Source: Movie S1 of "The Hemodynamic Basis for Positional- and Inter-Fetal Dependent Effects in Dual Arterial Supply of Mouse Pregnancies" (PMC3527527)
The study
The authors use MRI, fluorescence imaging and an electrical-circuit model to study how maternal blood reaches the placentas along the uterine horns of pregnant mice. Blood enters each horn from two sides: the uterine artery at the cervix end and the uterine branch of the ovarian artery at the ovary end.

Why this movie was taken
It is the non-ligated control for two companion movies in which one of the two arteries was tied off. An anaesthetised pregnant ICR mouse (E17.5) had its uterus surgically exposed and the horns spread out with vessels intact. FITC-dextran (500 kDa), a fluorescent tracer carried in the maternal blood, was injected through a tail-vein catheter and filmed with a fluorescence stereo microscope. Single greyscale panel; brighter means more FITC signal. Printed labels mark "Ovarian Artery", "Uterine Artery" (both with arrows) and "Uterine Horn". Methods state 1200 frames/min for 0.5 min, 50 ms exposure; no clock or scale bar is visible in the supplied frames, and the playback rate relative to real time is not stated.

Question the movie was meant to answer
When and along which paths does the injected tracer appear in the vessels and tissue of an unligated uterine horn?

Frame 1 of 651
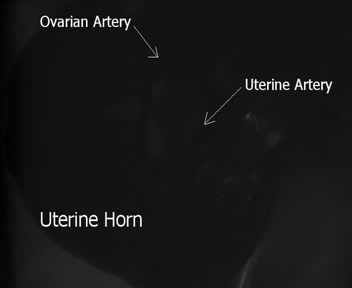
This late-pregnancy uterine horn is a chain of fetuses and placentas supplied by a maternal arterial loop that can fill from both ends: the uterine branch of the ovarian artery at the ovary end and the uterine artery at the cervix end. In mice generally, the loop runs along the mesometrial side and gives off radial and then spiral arteries to each placenta, where maternal blood percolates through trophoblast-lined spaces and exchanges gas and nutrients with fetal capillaries before draining into uterine veins.

FITC-dextran injected into the tail vein must first cross the right heart, lungs and left heart before the aorta can send it to both inlets. At 500 kDa it should stay largely in maternal plasma during a first pass, so its signal reports when labelled blood arrives. With neither artery tied, the experiment asks which inlet fills first and how far each stream reaches.

The horn is now in its pre-arrival state. Neither labelled artery stands out from the dark tissue, and no branching vessels or placentas are filled. The few faint patches near the uterine artery are probably autofluorescence or scattered light. Darkness here means unlabelled blood, not absent flow; the frame cannot show whether blood is moving.

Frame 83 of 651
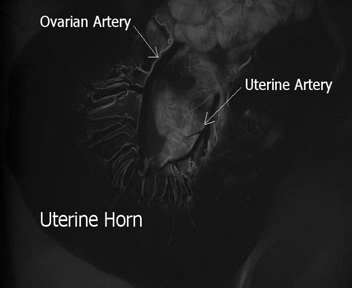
Labelled maternal blood has now reached the horn and is filling its arterial loop from both ends. FITC-dextran appears first in bowel vessels, about frame 39, then at both inlets: the ovarian artery with its nearest branches at about frames 43-47, and the vessels around the uterine artery at about frames 45-49. That small gap is too close to call at this image quality, so neither inlet clearly leads.

From the cervical side, comb-like branches light up in sequence around the lower part of the loop by frames 57-61, while the ovarian stream stays among its own first branches. The branches between the two groups fill last, at about frames 61-71. That order fits two streams meeting nearer the ovarian end, with the uterine artery covering more of the loop. In the companion horn with the ovarian artery tied, the branches instead fill in a single sweep from the uterine artery. In rats too, inflow is bidirectional with the larger share from the cervical end (PMC8409555).

No placenta shows a distinct blush; labelled blood may not yet have entered its blood spaces in quantity, or overlying tissue may hide it. The broad dark band beside the ovarian artery is probably a vein still carrying unlabelled blood, so this is an arterial phase. Tissue inside the loop and the neighbouring bowel brighten as their small vessels fill.

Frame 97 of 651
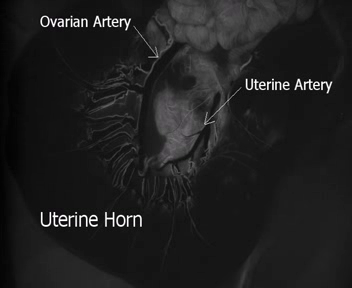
Labelled maternal blood is now moving beyond the comb of branches into long, thin arteries that run outward over the uterine wall. The two at the middle of the loop lengthen steadily by frame 88. Others then emerge beside the ovarian-end branches and on the cervical side past the uterine artery, so this spread occurs in territories near both inlets. These are probably wall arteries feeding the myometrium around each conceptus rather than the placental supply. Their apparent advance may partly reflect rising tracer concentration making fine vessels detectable.

The comb branches change little in extent, and there is still no clear placental blush. Tissue inside the loop and the probable bowel keep brightening, consistent with small vessels filling there. The broad bands beside the ovarian and uterine arteries stay dark; if they are veins, little labelled blood has yet drained back from the horn, and the arterial phase continues.

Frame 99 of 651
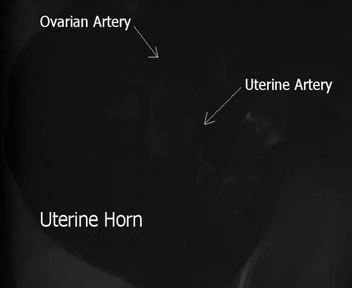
The horn itself has almost certainly not changed; this dark picture is probably a stray copy of the opening image. The FITC-dextran signal is missing at once from the ovarian and uterine arteries, the comb branches, the long wall arteries, the tissue inside the loop and the bowel, and what remains matches the unlabelled horn of frame 1.

Blood could not leave all these beds within two frames. Real washout would clear arteries first, while capillary beds stayed labelled and the veins, still dark at frame 97, brightened as tracer drained through them. A 500 kDa dextran should also remain in maternal plasma and recirculate. Nor did the excitation light fail, because the faint patches beyond the uterine artery persist; their presence without tracer supports the earlier reading of autofluorescence or scattered light.

The companion movie with the uterine artery tied shows the same dark picture at the same frame number, which points to how the files were made rather than to the circulation. The last real state of this horn is therefore the arterial phase at frame 97, without visible venous return.

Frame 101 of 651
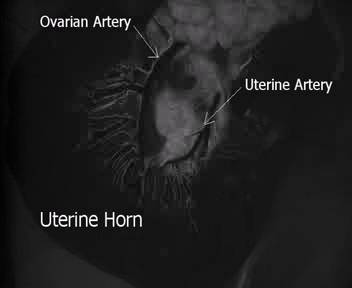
The horn is still in the arterial phase, with labelled maternal blood in its loop, comb branches and surrounding small vessels. The filled pattern is back by frame 101 and continues from where frame 97 left it. Blood took roughly 40 frames after its arrival to fill these vessels, so it could not refill arteries and tissue beds together in two frames; the dark picture was no pause in flow.

FITC-dextran again marks the ovarian artery, vessels beside the uterine artery, the comb branches and a long, thin wall artery reaching outward from the middle of the loop. The image is coarse here, so the finest arteries are under-represented. Tissue inside the loop and the probable bowel are also bright, as expected with filled small vessels. The broad bands beside both arteries stay dark, so if they are veins, little labelled blood has drained into them. No placenta shows a clear blush.

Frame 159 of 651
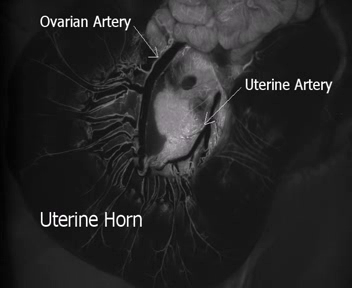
Labelled maternal blood keeps pushing into the finer arterial branches, and the uterine wall supply now reaches far from the loop. The sharp gain in detail by frame 103 is image recovery, but after that the long wall arteries brighten steadily, their contrast roughly doubling between frames 111 and 159, and show more of their length. Those from the middle of the loop fork repeatedly toward the far side of the horn, while others arch outward at the ovarian end and fan out on the cervical side. Both inlet territories are therefore perfused, although rising tracer concentration probably exaggerates the advance.

Tissue inside the loop and the probable bowel also brighten steadily, as expected while plasma tracer fills their small vessels. The broad bands remain dark, and dark channels running beside the bright comb branches look like paired veins. Venous return is still largely unlabelled, probably because blood lingers in large placental spaces, though haemoglobin in thick veins could mask some tracer. Small bright spots with hazy edges at the comb tips could be early placental entry or wall capillaries; no whole placenta blushes.

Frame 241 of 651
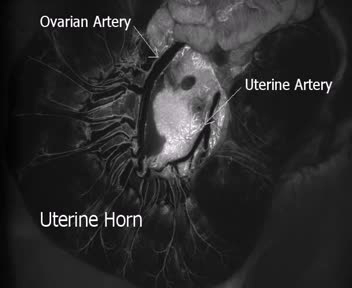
The concentrated front of the bolus reaches its peak in the horn's arteries and begins to pass. The comb branches keep brightening, peak at about frames 200-220, ovarian-end ones first, and those at the ovarian end are already slightly dimmer by frame 241. The long forked wall arteries, farther downstream, are still gaining and show clearly more contrast than at frame 159. The probable bowel follows the same course, brightest near frame 220 and just past its peak by 241, while fine bright vessels appear on its surface.

The tissue inside the loop, probably mesometrium with fat, brightens until about the end of this stretch, and its haze resolves into a dense mesh of bright short vessels, first beside the uterine artery and then near the ovarian end. This fits capillaries and small venules filling behind the arterial front, although leakage from some vessels cannot be excluded.

The spots at the comb tips do not stay still: they grow brighter and widen away from the loop. They lie where radial arteries would enter the placental sites, so early placental entry is plausible, but filling of the overlying wall would look similar. The large probable veins stay dark, so venous return from the horn is still not evident.

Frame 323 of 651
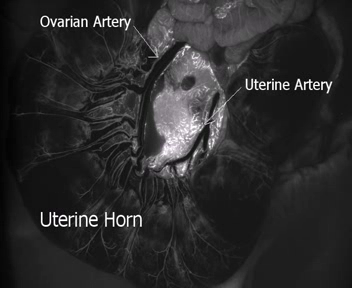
The bolus is passing out of the first arteries and into the smaller vessels of the uterine wall. The comb branches lose about a fifth to a quarter of their contrast, the even central haze inside the loop dims by about a sixth, and the probable bowel dims by a similar amount. Most wall arteries peak near frame 280 and start to weaken, later than the combs that feed the horn, while the most distant ones still gain.

Between those arteries, haze and a fine mesh build up in both inlet territories and toward the far side of the horn, probably as myometrial capillaries and small venules fill. At the tips of several comb groups the spots have widened into rounded patches, clearest on the lower side and at the ovarian end. Late mouse placentas would be expected there, so tracer may be entering placental blood spaces, but a capillary net in the wall above each placenta could give the same outline.

Inside the loop, short winding vessels brighten beside the uterine artery as the central haze dims, so capillaries are probably emptying into venules. That weakens leakage as the main cause, since leaked 500 kDa dextran should linger.

The large veins remain dark except for a barely visible pale line that begins in the ovarian-end vein, where a side vein joins it.

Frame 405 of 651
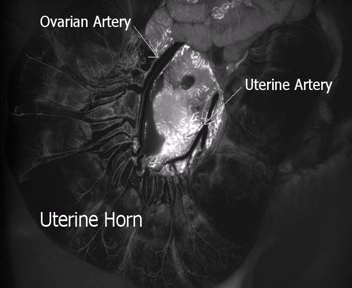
The horn moves from an arterial to a microvascular phase, and the first labelled venous blood appears. The forked wall arteries near the middle of the loop and on the cervical side lose a little more contrast, reaching about two-thirds of their peak, while haze and mesh between them persist. The concentrated bolus has probably passed, leaving more dilute recirculating tracer; the central tissue inside the loop stops dimming at about frame 365 and begins to rise again, which fits that return.

In the vein beside the ovarian artery, a thin pale line flanked by dark blood strengthens and extends toward the ovary. Below the junction with an unlabelled side vein, pale signal runs along the outer edge of the main vein; beyond the junction it continues nearer the centre. That is what layered flow predicts, with dark blood from the side vein pushing the labelled stream inward, and it implies drainage toward the ovary. A small vessel lying on the vein is an alternative. Most of this vein and the one beside the uterine artery stay dark.

Rounded patches now outline several comb-tip sites along the ovarian end, the middle and the lower side, and keep brightening while the arteries weaken. They behave like a slowly filling blood pool, so placental filling is plausible, though overlying wall capillaries remain possible.

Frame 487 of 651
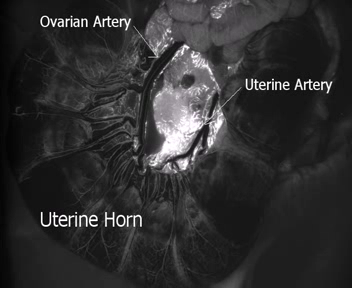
Labelled plasma keeps accumulating in slow vessel beds while the arteries hold a lower, steady level. The forked wall arteries no longer fade; their contrast is unchanged or slightly higher, and the bowel is flat, as expected once diluted tracer recirculates at a nearly constant concentration.

Beside the uterine artery, the winding small vessels brighten and merge into a nearly continuous glow. The merging is partly camera saturation, since about a third of this area reaches the display limit by frame 487, but neighbouring unsaturated vessels brighten too, so the filling is real. Slow venules and capillaries holding recirculating plasma would explain it; leakage from some vessels cannot be separated.

The rounded patches at the comb tips also continue to brighten, faster than the wall beyond them, so tracer is collecting at these sites rather than spreading evenly. Whether that pool lies in placental blood spaces or the overlying wall is still unresolved.

The pale line in the ovarian-end vein strengthens modestly, and the side vein joining it begins to lighten. Some venous return is probably labelled, though most of both broad veins stays dark. The wall over the cervical conceptuses shifts slowly, so small brightness changes there may be movement.

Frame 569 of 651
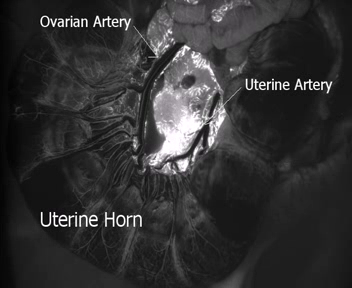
The horn is in a slow late phase in which arteries stay level while small vessels and veins gain label. The long wall arteries keep about the same contrast, so arterial plasma tracer has probably settled near a mixed, recirculating level. Haze and mesh in the wall persist or brighten slightly in both inlet territories, and the rounded comb-tip patches continue their steady rise.

Beside the uterine artery, the glow swallows more of the winding vessels, but by frame 569 about half of this area is saturated, so its apparent spread overstates the change. Slow venular filling or some leakage could underlie the part that is real.

Venous labelling progresses. The pale line along the ovarian-end vein is clearer, still edged by darker blood, and side veins draining the ovarian-end and lower combs are slightly lighter than before. This favours layered venous return over a small vessel lying on the vein, although the darkest parts of both broad veins have changed little.

On the cervical side, the wall over neighbouring conceptuses changes outline slowly, probably through uterine contraction or fetal movement, so brightness changes there are not reliable evidence of filling.

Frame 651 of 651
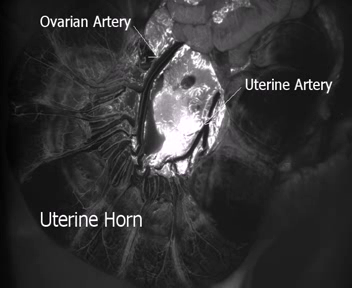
Venous return becomes easiest to see in this last stretch. The side vein draining the conceptuses at the ovarian end, dark for most of the movie, turns grey by frame 651, and its labelled blood continues as a pale layer along the near edge of the main vein, beside the earlier central line and a remaining dark stream. Side-by-side layers that match what each tributary carries are strong evidence of labelled blood draining toward the ovary. The veins beside the uterine artery and among the combs lighten more weakly, although light from the bright tissue around them contributes there.

Much venous blood is therefore still dilute or unlabelled. Haemoglobin absorption can dim tracer in thick veins, but it does not hide it completely, since these streams show. If these roughly 600 frames play at the recorded rate, they span about 30 seconds, so transit through the slowest beds takes at least a large part of that time.

No new arterial territory fills. The rounded patches at the comb tips reach their brightest, while the middle comb branches weaken a little; the glow beside the uterine artery is mostly saturated, so its true level is unknown. Overall, tracer enters this unligated horn at both inlets, passes from combs to wall arteries and small vessels, and finally begins to leave in ovarian-end veins. When blood entered the placentas remains unresolved.

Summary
The uterine horn is fed by a maternal arterial loop open at both ends, with comb-like branches running from it toward each conceptus. Frame numbers give the timing, because playback rate is unstated; at the recorded 20 frames/s, 100 frames would be 5 s.

FITC-dextran reached both inlets at about frames 43-49. Comb branches then filled around the cervical and lower side of the loop by frames 57-61, and the branches between the two streams last, at about frames 61-71. Long, forked wall arteries became visible from about frame 83 and showed most of their length by frame 159. The dark frame 99 is probably a stray copy of the opening image; filling continues from frame 97 to frame 101.

The bolus peaked in the combs and bowel at about frames 200-220 and in most wall arteries near frame 280. Those wall arteries fell to about two-thirds of peak or a little above by frames 365-405 and then held steady, as expected for dilute recirculating plasma. Small vessels of the loop tissue and wall filled behind them. Rounded patches formed at the comb tips by frames 323-405 and brightened to the end. Labelled venous blood appeared as a thin line in the ovarian-end vein from about frames 323-365, and a side vein there turned grey by frame 651.

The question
The movie answers most of this. The order is both inlets (43-49), lower combs (57-61), middle branches (61-71), wall arteries (83-159), small vessels (from about 160), then ovarian-end veins (from about 323). Two streams meeting nearer the ovarian end explain the fill order, and the companion horn with its ovarian artery tied fills instead in one sweep from the uterine artery. Flow direction was inferred from fill order, not from moving blood. The inlets differ by too few frames to say which led.

Placental entry is unresolved. The rounded patches lie where placentas would be expected, but could be overlying wall capillaries. Absolute times depend on the unstated playback rate.

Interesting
1. The ovarian-end vein carries labelled and dark blood side by side (frames 323-651). The pale line moves from the outer edge toward the centre where a dark side vein joins, and when that side vein turns grey a second pale layer appears. This suggests layered return toward the ovary, with conceptuses draining at different times. Confidence is moderate to high; a vessel lying on the vein is the main alternative. Tracking labelled red cells through the junction would test it.

2. The small vessels beside the uterine artery brighten and merge between frames 241 and 651, while wall arteries fall and then level off. Saturation covers about two-thirds of that area by the end, but unsaturated neighbours brighten too. Slow venular filling or leakage could explain the real part. Shorter exposures, two dextran sizes and sections after flushing would test it.

3. The comb-tip patches rise steadily for hundreds of frames after the arteries have peaked, and hazy radial bands form between them (frames 323-651). The patches probably mark placental sites, filling like a slow blood pool, and the bands the wall between conceptuses. Confidence is low to moderate. Sectioning labelled horns, or depth-resolved imaging, could test this.

